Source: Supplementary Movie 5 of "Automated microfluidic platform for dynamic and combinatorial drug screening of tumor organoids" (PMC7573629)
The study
The authors build an automated microfluidic device with 200 small gel-filled wells under channels that supply medium or drugs, culture human cells and patient-derived organoids in it in 3D, and image them live over days.

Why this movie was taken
It is one of several time lapses used to test which kinds of 3D culture the device can support; this one uses the human breast cancer cell line MDA-MB-231. The cells were seeded in a 1:1 mix of Matrigel and growth medium (DMEM with 10% serum), with medium replaced every 48 h; no drug treatment is mentioned for this movie. It is a single greyscale view, apparently phase contrast, which the paper uses for growth imaging; no fluorescent marker is shown. The paper's stated objective is 10x. The printed clock runs from 0 to 4620 min (77 h) over 155 frames, which works out at about 30 min per frame if evenly spaced. Scale bar 100 µm.

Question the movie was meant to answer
How do the number, shape, position and arrangement of the cells in the gel change, if at all, during several days on the device?

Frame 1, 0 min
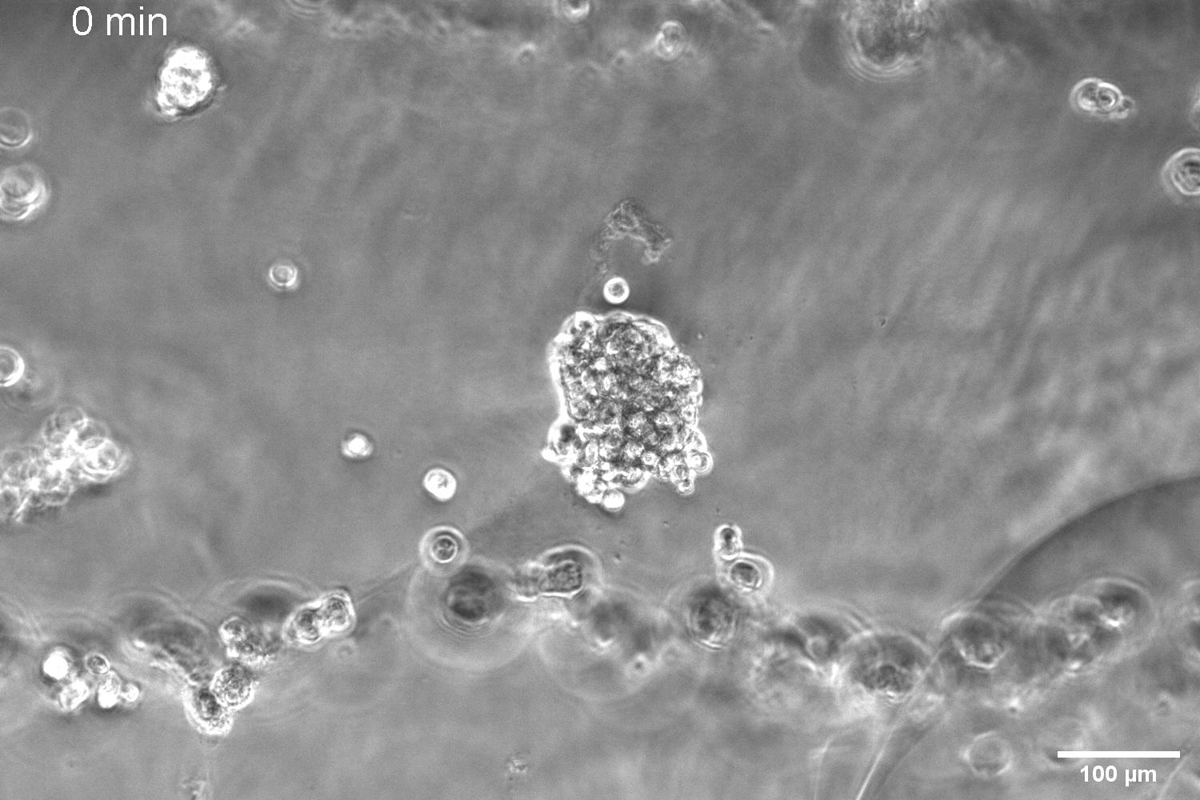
The system is a small population of MDA-MB-231 cells in a soft Matrigel mix, a laminin- and collagen IV-rich basement-membrane matrix, with medium supplied from the channel above. The line comes from a triple-negative breast cancer. Other work describes it as mesenchymal-like: it has little E-cadherin, so its cells adhere weakly to each other, and they grip matrix through integrins, push out actin-driven protrusions and use proteases or squeezing to move through gel. The cells could therefore divide in place, disperse, or find one another and form new contacts, and the movie tests which of these the device permits over 77 h.

At the start, the cells have barely engaged the matrix. Single cells are round and refractile, without clear elongated protrusions, as expected of cells recently suspended in gel. The central aggregate, roughly 120 by 160 µm, consists of many small rounded units with a knobbly outline, suggesting loosely packed cells rather than a smooth, compacted spheroid; it was probably seeded as a clump, and some units may be dead or blebbing. Smaller clumps and single cells lie around it, many in a band below, at several depths, perhaps along a gel boundary. Without a viability marker, brightness alone cannot separate live rounded cells from dying ones.

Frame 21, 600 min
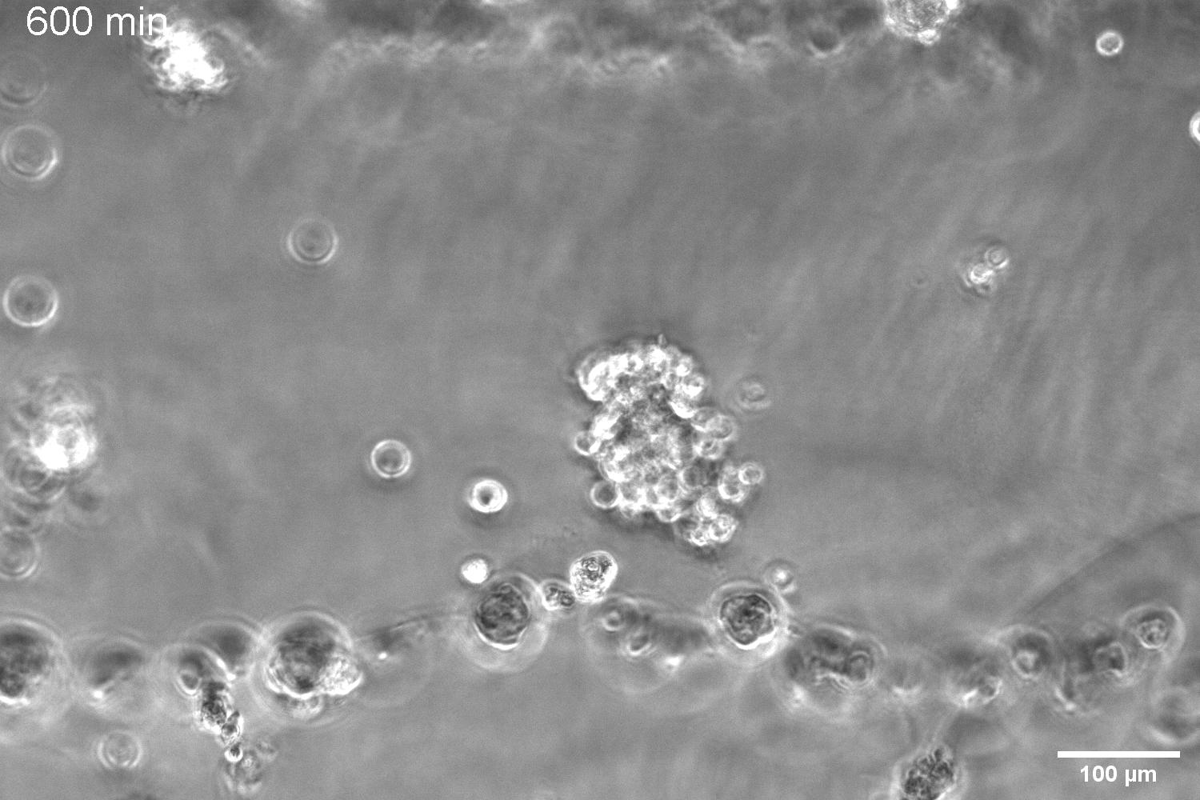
The MDA-MB-231 cells have begun to engage the matrix, and the central aggregate is loosening rather than compacting. Over 10 h its fairly continuous margin breaks up into separate round cells with gaps between them, most obviously along the lower and right edges, and fine spikes appear at its border from about 300 min. This fits weak cell-cell adhesion, with actin-driven protrusions probably gripping the gel through integrins.

The aggregate also appears to recruit. At 390 min a cell below its lower right corner sends a thin process toward it; by 510 min that cell is gone from its place and the corner is drawn into a point, which has rounded up by 600 min. The cell probably pulled itself in, though chance contact or guidance by a soluble cue cannot be separated here.

Many isolated cells remain round. Their shared shift of roughly 25 µm is better explained by gel or stage drift than migration. No division is clear, so the changed outline reflects rearrangement more than growth.

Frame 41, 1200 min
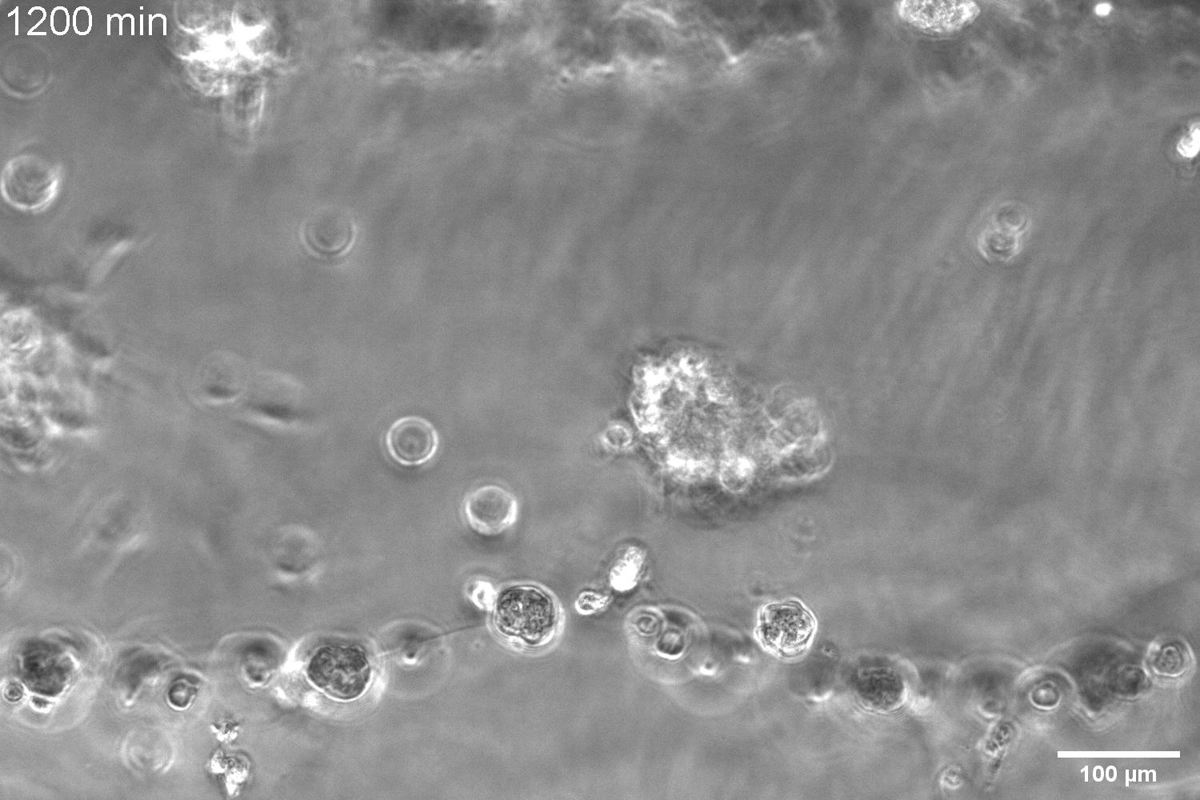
The MDA-MB-231 clumps now shed motile cells, so dispersal outweighs the recruitment suggested earlier. The left-edge clump changes first: elongated processes reach into the gel by 690 to 810 min, and by 1200 min elongated and rounded cells lie 100 µm or more beyond it. This fits mesenchymal migration, with actin-driven protrusion and myosin contraction pulling cells through a compliant matrix; whether they use proteases or squeeze through pores cannot be seen.

The central aggregate spreads sideways more than it scatters. A cell protrudes on its left from 810 min and stays close, while round cells bulge from its right side by 900 min. That side then forms a blurred lobe, probably because cells are moving to another depth, so apparent area is a poor measure of growth.

Many isolated cells stay round, so matrix contact alone has not triggered migration. A rounded body in the lower band shows a cleft at 1110 min and lobes at 1200 min, perhaps division or rearrangement within a small cluster.

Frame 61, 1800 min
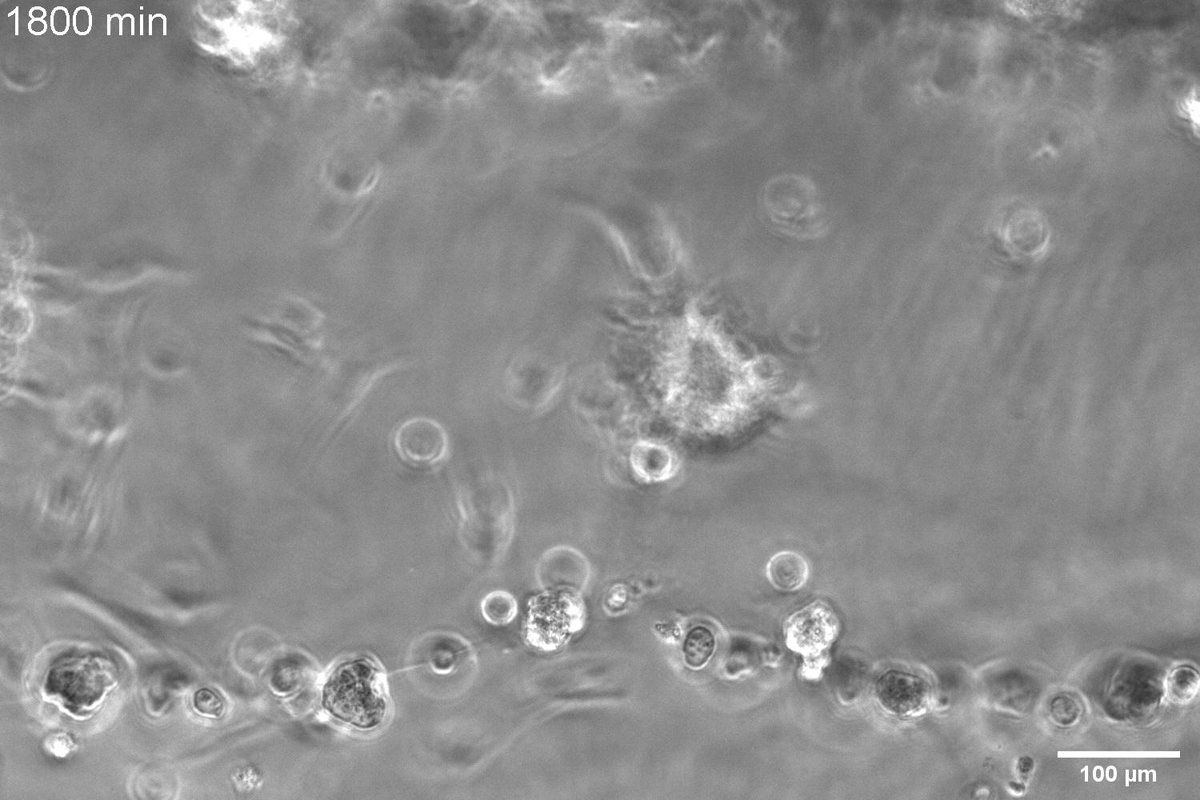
Dispersal now dominates, and the MDA-MB-231 cells are occupying the gel as individuals. The left-edge clump loosens into branching trains of elongated cells by 1290 to 1500 min; by 1800 min few cells remain at its visible core, while spindle-shaped cells lie across the gel toward the central aggregate and below the lower band. Such trains could mean that cells follow tracks opened by leaders, but no matrix is visible to test this.

The central aggregate exchanges cells with its surroundings. Its right lobe recedes by 1410 min and round cells stand out at its margin from 1500 min. The bright body below, perhaps two cells, holds its place until about 1620 min; at 1650 to 1680 min paired processes bridge it to the aggregate's lower side, and by 1800 min it sits against the margin. So recruitment continues, probably as contraction along these processes draws the two together, though which side extended them cannot be told. By 1800 min, long processes extend from the aggregate's upper side, though defocus hides whether whole cells have left.

In the band, one compact cluster sprouts a bud by 1800 min, which could be an emerging cell or blebbing. No division is clear.

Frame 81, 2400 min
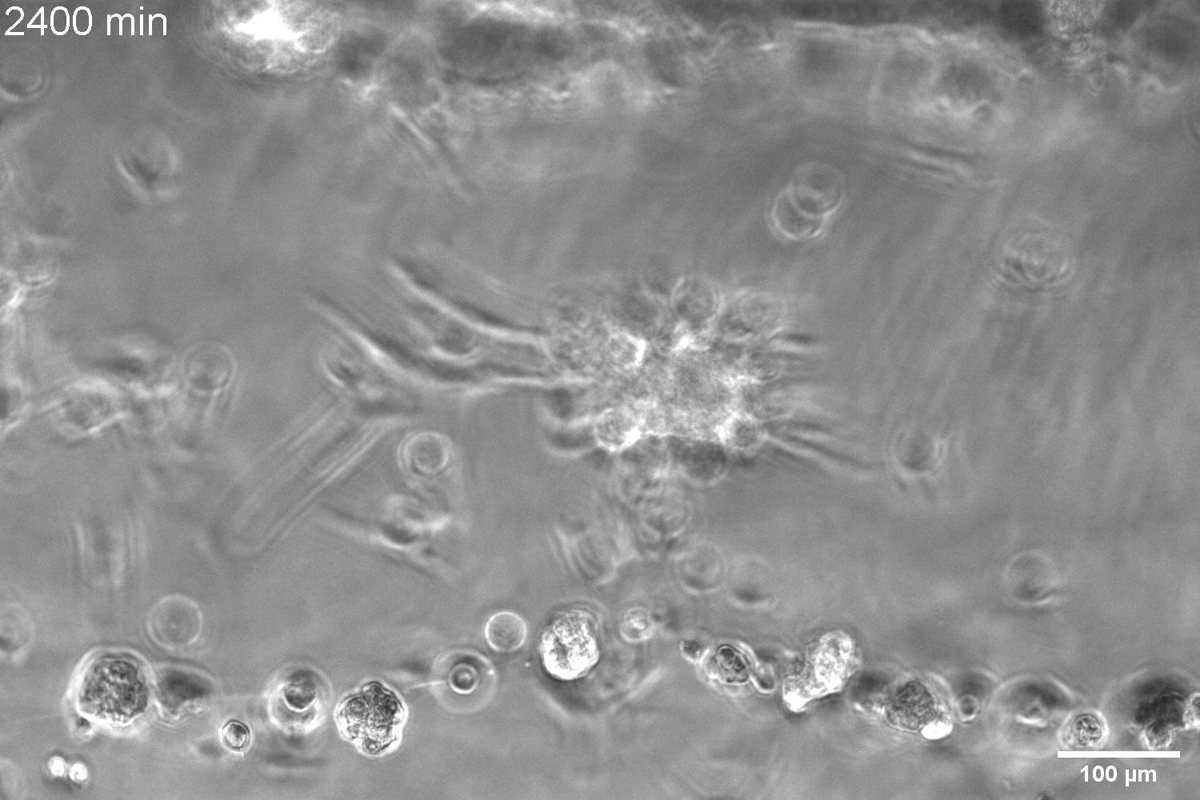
The central MDA-MB-231 aggregate now invades the gel from several sides, becoming a source of cells as the left-edge clump did. One process from its upper left stretches well over 100 µm by 2010 min, several strands follow that side by 2310 min, and shorter ones emerge on the right by 2400 min. Below it, overlapping cells bulge out at 2100 min and form a column toward the band by 2310 min. Such multicellular trains fit weak adhesion, with followers probably using matrix tracks opened by leaders.

Traffic still runs inward: the doublet below merges into the margin by about 2010 to 2100 min. In the band, a round cell reaches the budding cluster by 1890 min and then joins its outline, so this cluster grows partly by capture.

Division is now plausible: an elongated cell right of the aggregate at 1890 min is replaced by two similar round cells at 2010 min, though arrival of a second cell remains possible. Most band clusters stay compact, so invasion differs between neighbours.

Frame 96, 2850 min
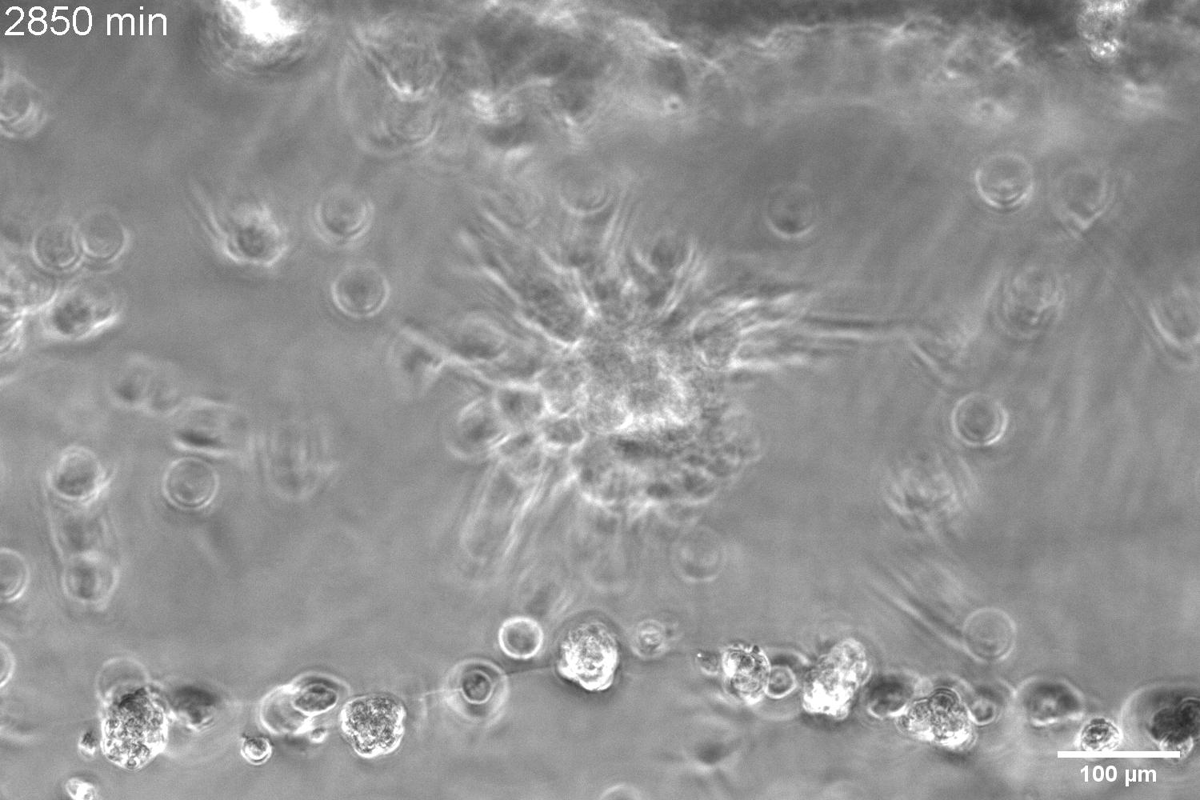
The central MDA-MB-231 aggregate switches from a few invasive strands to near-radial invasion, then partly withdraws. Elongated cells fan from its upper left by 2550 to 2640 min and from its lower left by 2640 min; by 2700 min strands leave most of its margin, so many border cells are now probably using actin protrusion and matrix traction. The column below joins the core as a tapering tail by 2640 to 2760 min, but by 2850 min that side is a blunt, knobbly lobe, so the advance is reversible.

Between 2760 and 2850 min, the outer strands, beyond about 160 µm from the core's centre, thin out and rounded cells become common, including where elongated trains had filled the left side. The band clusters stay equally sharp throughout, so a change of focal plane does not explain the withdrawal. Detachment, mitotic rounding or a shared disturbance could; the scheduled 48 h medium change is close, but its timing is not shown.

Beside the aggregate, one round cell is overlapped by another at 2760 min. A second round cell had already come within about 50 µm of it by 2730 min, so arrival is likelier than division. Band clusters still mostly stay compact.

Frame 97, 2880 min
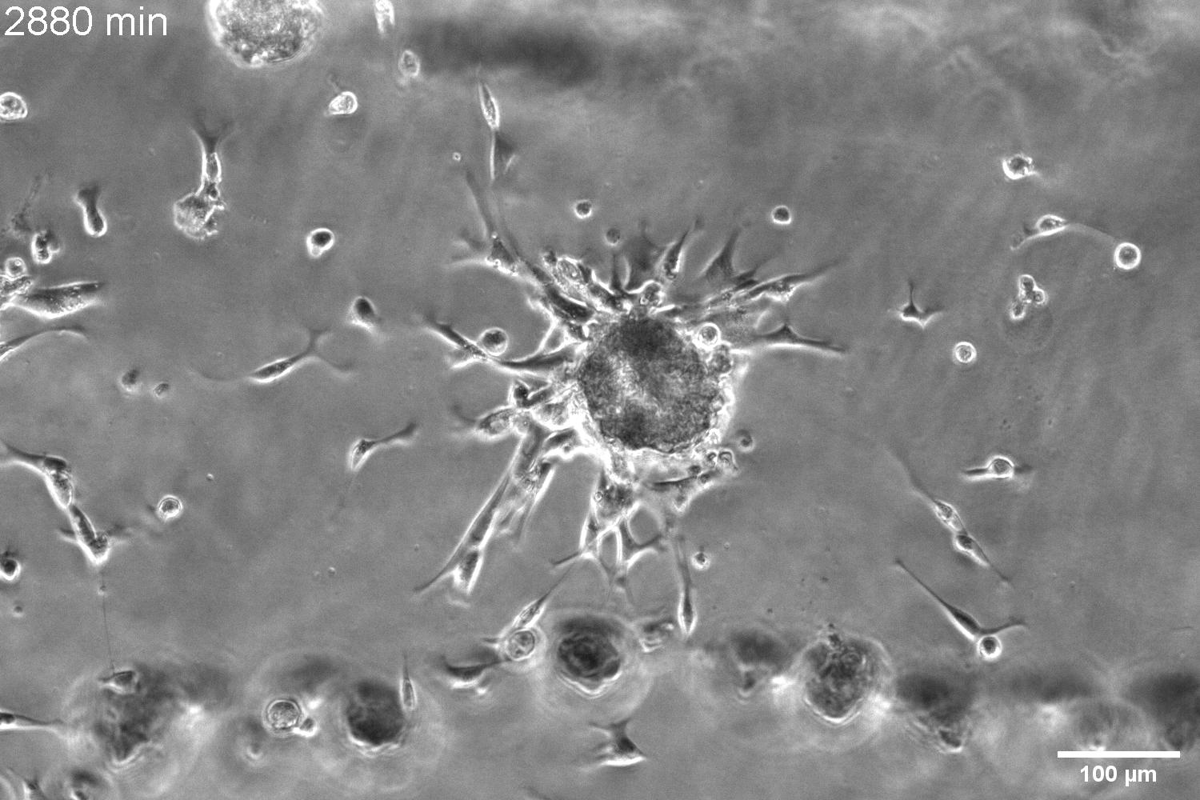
The MDA-MB-231 aggregate is still an intact source of invading cells, and the refocus at 2880 min finally shows its structure. Almost every contour sharpens or blurs within 30 min while the core, the band clusters and several outlying cells hold their places, so the change is in focal plane, not behaviour. A dense core about 120 µm across persists. Its outline covers roughly two-thirds of the area that the loosely packed aggregate covered at 0 min, so export has probably stripped the looser rim without using up the compact interior; proliferation could be replacing some cells, but this is unproven.

Spindle-shaped and multipolar cells radiate from most of its margin, some still joined in branching strands below, others separate in the gel, consistent with mesenchymal migration. Truly round cells persist among them. Many elongated cells share one plane, so some may be crawling along a flat surface or gel boundary; the band clusters lie at another depth.

In sharp focus the outgrowth reaches about as far as it did at 2850 min, so the withdrawal and rounding before the refocus were at least partly real. The clock reaches 48 h here, so the medium change may have prompted refocusing.

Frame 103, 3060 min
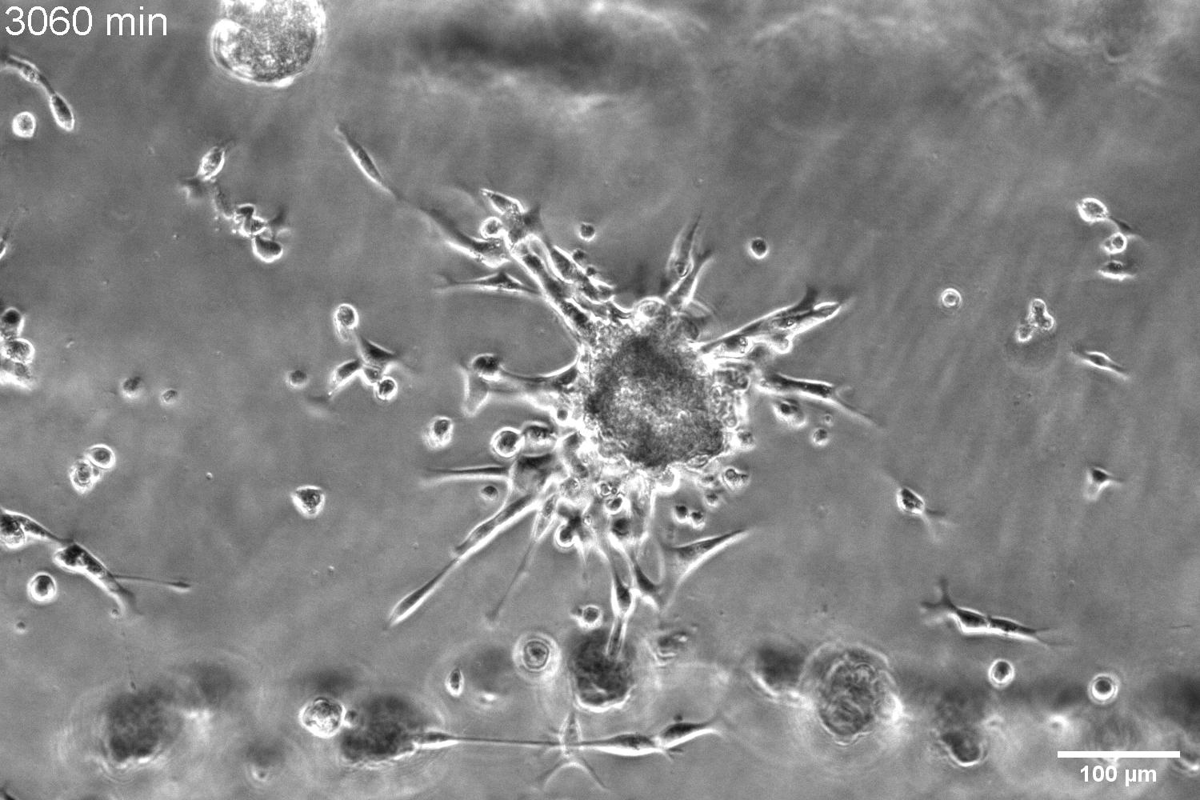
The MDA-MB-231 cells keep invading from the core, but each protrusion is dynamic: cells extend, pull and release within an hour or two. The lower column narrows into parallel strands that reach a band cluster by about 2910 to 2970 min, splay over it at 3000 min, then shorten to thin processes; the different focal depths leave true contact unproven. A cell at the lower right similarly stretches a long arc by 3000 min and draws it in by 3060 min. This fits actin-driven extension followed by myosin contraction when adhesions yield.

Proliferation is now visible. A large round cell at the right, tied to a neighbour by a thin fibre at 2880 min, is a figure-of-eight at 2910 min and two spread cells at 2940 min, as expected of mitotic rounding, cytokinesis and respreading. A round cell just beside it becomes two touching cells at 2970 min, probably a second division.

Between 3030 and 3060 min, many cells left of and below the aggregate round up together while focus stays sharp, and the core and band clusters shift together by about 10 µm. So synchronous a loss of spread shape suggests a shared disturbance more than mitosis, but its cause is not visible. The core stays similar in size.

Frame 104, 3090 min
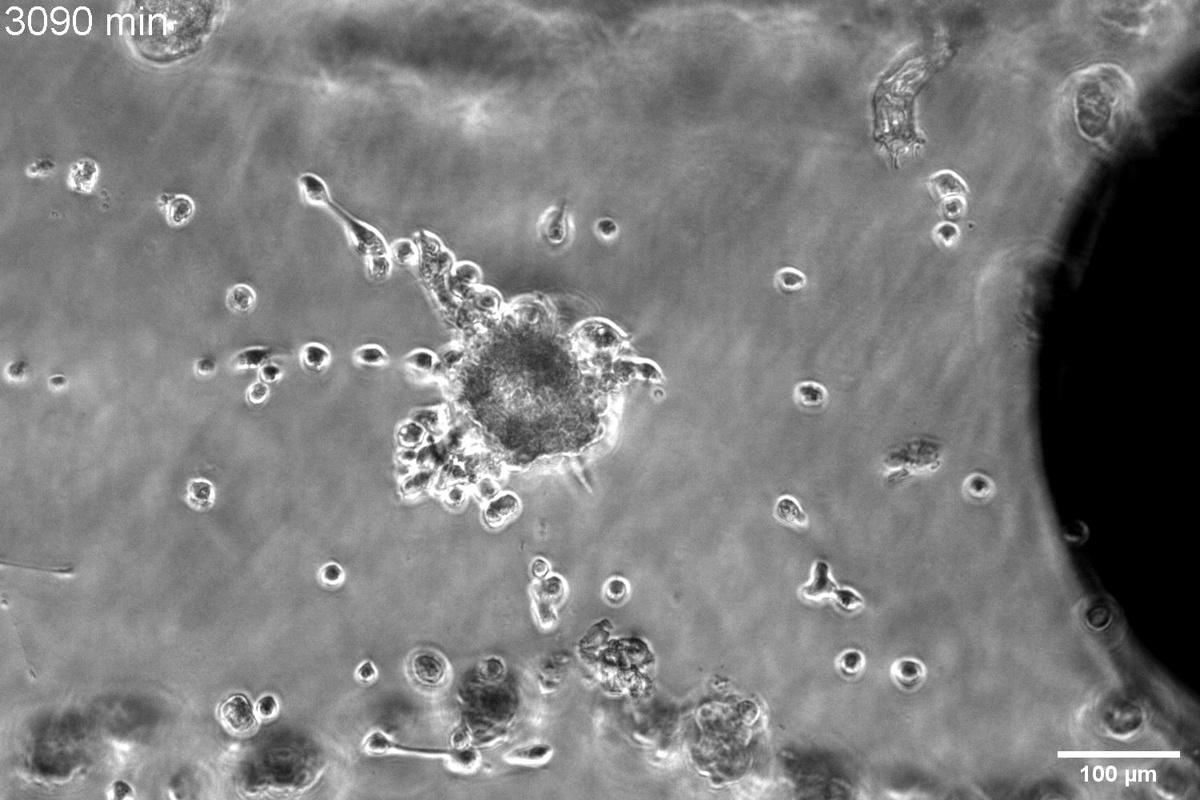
The MDA-MB-231 cells abandon their invasive shape almost all at once, in a mechanical disturbance rather than a programmed switch. The radial strands present at 3060 min are mostly gone: those at the lower left collapse into a knobbly lobe, the left side leaves a row of separate rounded cells, and the downward strands leave short spikes and a small detached group. Adhesions probably released while myosin pulled the protrusions in; mitosis would not be this synchronous.

A large dark curved body, probably a gas bubble, now sits at the right. Cells shift left by about 75 µm at far left, 105 µm at the core and over 125 µm at right, so the gel appears squeezed, not just moved by the stage. This gives the rounding I reported at 3060 min a plausible cause, as could medium handling or cooling.

The core keeps its size. A few cells remain drawn out with bulbous ends. Rounding alone does not show death; respreading would show survival.

